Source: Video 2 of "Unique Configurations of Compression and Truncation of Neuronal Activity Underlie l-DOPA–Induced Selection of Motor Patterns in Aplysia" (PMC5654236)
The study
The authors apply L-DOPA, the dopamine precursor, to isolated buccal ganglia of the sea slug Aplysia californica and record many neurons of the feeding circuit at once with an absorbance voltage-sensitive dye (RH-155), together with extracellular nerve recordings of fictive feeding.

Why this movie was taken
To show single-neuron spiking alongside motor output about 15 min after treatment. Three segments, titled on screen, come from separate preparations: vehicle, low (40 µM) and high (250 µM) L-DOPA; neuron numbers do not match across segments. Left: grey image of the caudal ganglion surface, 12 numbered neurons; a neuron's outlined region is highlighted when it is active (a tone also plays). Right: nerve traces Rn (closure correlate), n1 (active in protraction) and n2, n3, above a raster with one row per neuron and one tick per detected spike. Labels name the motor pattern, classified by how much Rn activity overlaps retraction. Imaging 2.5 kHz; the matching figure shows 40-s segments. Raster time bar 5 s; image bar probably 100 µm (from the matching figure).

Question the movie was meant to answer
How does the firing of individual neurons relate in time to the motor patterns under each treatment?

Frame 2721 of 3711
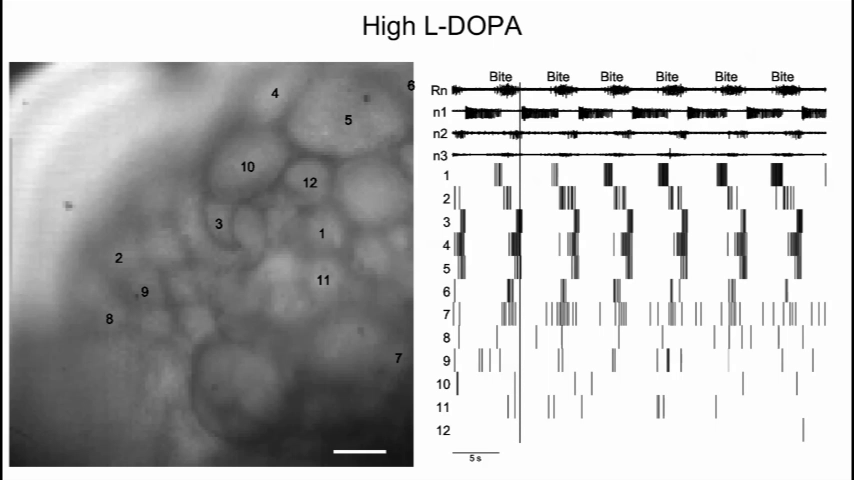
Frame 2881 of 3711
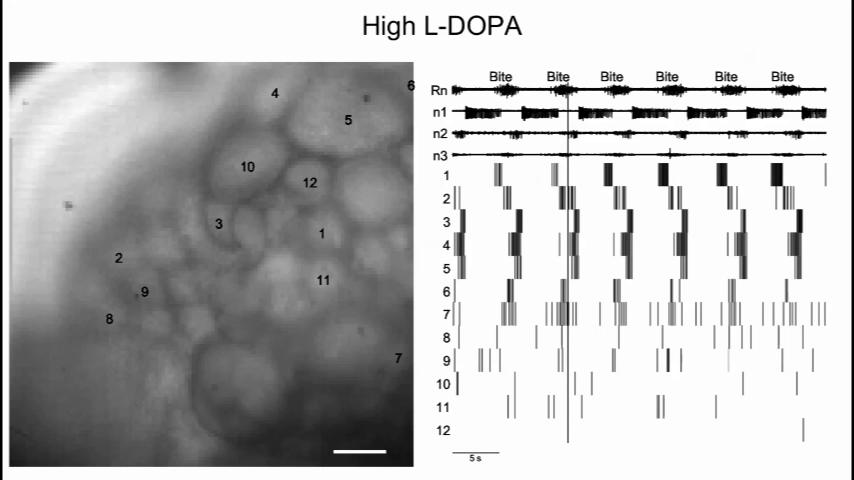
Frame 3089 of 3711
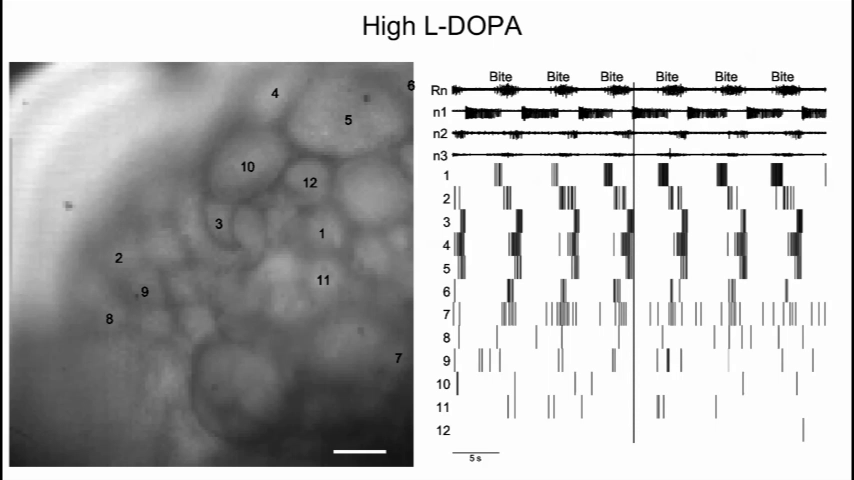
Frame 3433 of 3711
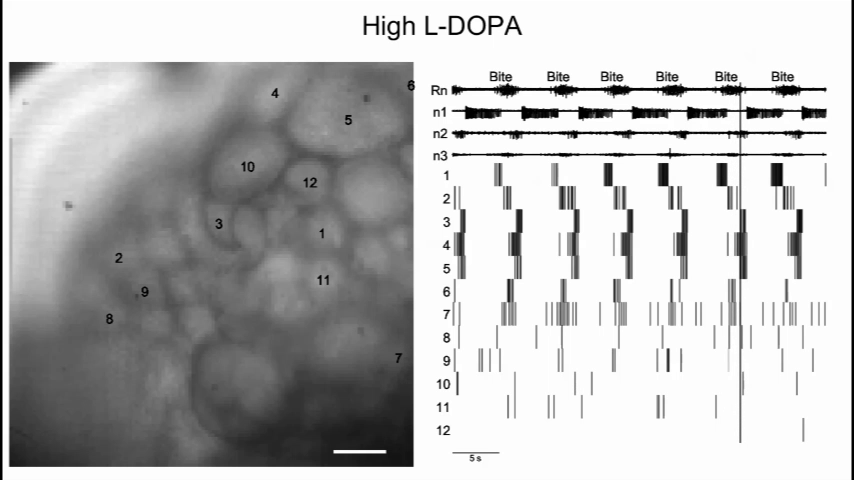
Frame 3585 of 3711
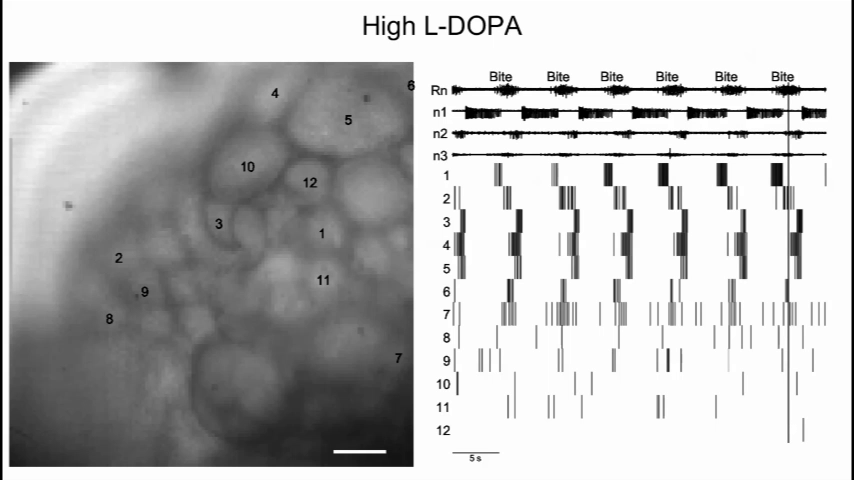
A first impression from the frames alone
Neuron 1 appears to start earlier in successive protractions while its stop stays tied to the end of protraction. The notes report a variable and later longer burst. In the raster, the lag from n1 onset to neuron 1 onset seems to shorten overall from about 3.3 s in the first protraction to about 2.5 s in the last ones, though the fifth breaks the trend. The end remains close to n1 offset and the period stays near 6 s. One edge of the burst would then drift while the other stays locked, implying separate control of onset (excitability or ramping input) and offset (probably inhibition at the switch). Slowly accumulating dopamine or activity-dependent facilitation could cause this. The final value rests on a single spike before the record ends.

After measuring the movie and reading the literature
One neuron's burst lengthens over six bites
In one sea slug ganglion given a high dose of L-DOPA, one of twelve displayed neurons began firing progressively earlier before the end of protraction over six fictive bites, while it kept stopping at the same moment; the cause is untested.

What could not be tested comes first. No other movie shows this cell, no raw optical trace is given, and nothing here tests a cause. The finding rests on 1 of 12 neurons, in one preparation, over six bites.

Within those limits the observation is real in the pixels. Neuron 1 fires one burst late in each protraction. Measured as the first reader did, from n1 onset, the shortening is weak (3.14 to 2.59 s, p 0.23). Measured back from n1 offset, the start moves earlier: 0.82, 0.86, 1.04, 1.18, 1.24, 1.39 s (p 0.0028). That reference was chosen after seeing the data, and the smallest steps are below one pixel. The end stays within about 0.1 s of n1 offset. Burst duration and tick ink rise (p 0.011 each), though bite two dips. n1 duration, period and first Rn activity do not drift.

Several results weaken it. Neurons 2, 3, 5 and 7 also give strong rank trends in some edge, mostly of 0.2 s or less, and ink leans upward in neurons 4 and 8. Correction for twelve neurons leaves about 0.034; adding the measures tried removes significance. Large Rn units give a noisy rise, so fixed closure timing holds only for first Rn activity. A detection change at this one cell cannot be excluded.

Video 3 is pooled and cannot help. The vehicle segment has one pattern and the low-dose segment no matching cell.

The source paper prints this raster in Fig. 3B3 and every protraction burst in Fig. 4A1. There, the top High block is a wedge that opens from about -0.6 to -1.2 s and then levels off. Only one of three visible blocks does so. That it is neuron 1, in time order, is my inference from row count and cycle time. If so, this is a warm-up that saturates, and not a steady drift. The text I read compares latency between treatments and does not analyse it by bite number.

The most likely reading, at about 45%, is cycle-to-cycle build-up of drive or excitability, with the burst ended at the switch. Inhibition at the switch, dopamine dependence and separate control of the two edges are untested. Chance selection (25%), a local detection artefact (15%) and the nerve-2 stimulus just before recording (10%) remain open.

The nearest paper opened, PMC8222659, describes repetition priming of closer motoneurons. What is left as new is small: a drifting start with a fixed end, in one protraction-phase cell.

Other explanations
1. Chance trend selected from 12 neurons and several measures (about 25%). For: n = 6, post-hoc choice, strong rank trends in neurons 2, 3, 5 and 7 as well. Against: size of the shift (5 px) and agreement of duration and ink.

2. Spike-detection artefact at this cell (about 15%). For: fixed threshold, sparse ticks in bites 1-2, no raw trace. Against: rows 2, 3, 5 and 6 do not gain ink consistently. Local focus cannot be checked; the ganglion picture is a still.

3. After-effect of the 15 s nerve-2 stimulus given just before recording (about 10%): not separable from activity-dependent build-up; segment position in the 2 min record is not stated.

4. Slow dopamine accumulation (about 5%). Against: L-DOPA was already in the bath 15 min and period does not drift; not tested directly.

5. Consequence of n1 duration (under 5%): no n1 trend; lead versus n1 duration r 0.23, p 0.67.

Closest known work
Nearest opened: PMC8222659 (passages). Repeated CBI-2 stimulation progressively raises radula-closer motoneuron firing in retraction (repetition priming). Same: cycle-by-cycle growth of firing in the buccal circuit. Left as new: drift of burst start with a fixed end in a protraction-phase cell, under L-DOPA, in 1 cell.

PMC5654236 (source, opened): treatment-level shift to shorter latency and higher rate in protraction neurons; no within-record trend.

PMC3398049 (passages): RH-155 imaging, neurons joining some cycles and not others in Tritonia and Aplysia pedal ganglia. Differs: all-or-none participation.

PMC3660298 (passages): asymmetric phase locking in cat fictive locomotion. Differs: slow drift removed before analysis.

PMC5144695 (Siniscalchi 2016): seen in a reference list only, not opened.

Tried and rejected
Lag from n1 onset: p 0.23, replaced by lead before n1 offset (a post-hoc choice). Coupling to first Rn activity, n1 duration or period: no trend; large Rn units gave a noisy, non-significant rise. Detection drift across all rows: not consistent, though neurons 4 and 8 lean up. Repeat in Low or Vehicle: no matching cell. Matching movie bites to Fig. 1E: resolution too low, ambiguous. Seventh protraction: truncated. Wedge in the other two Fig. 4A1 High blocks: not seen.

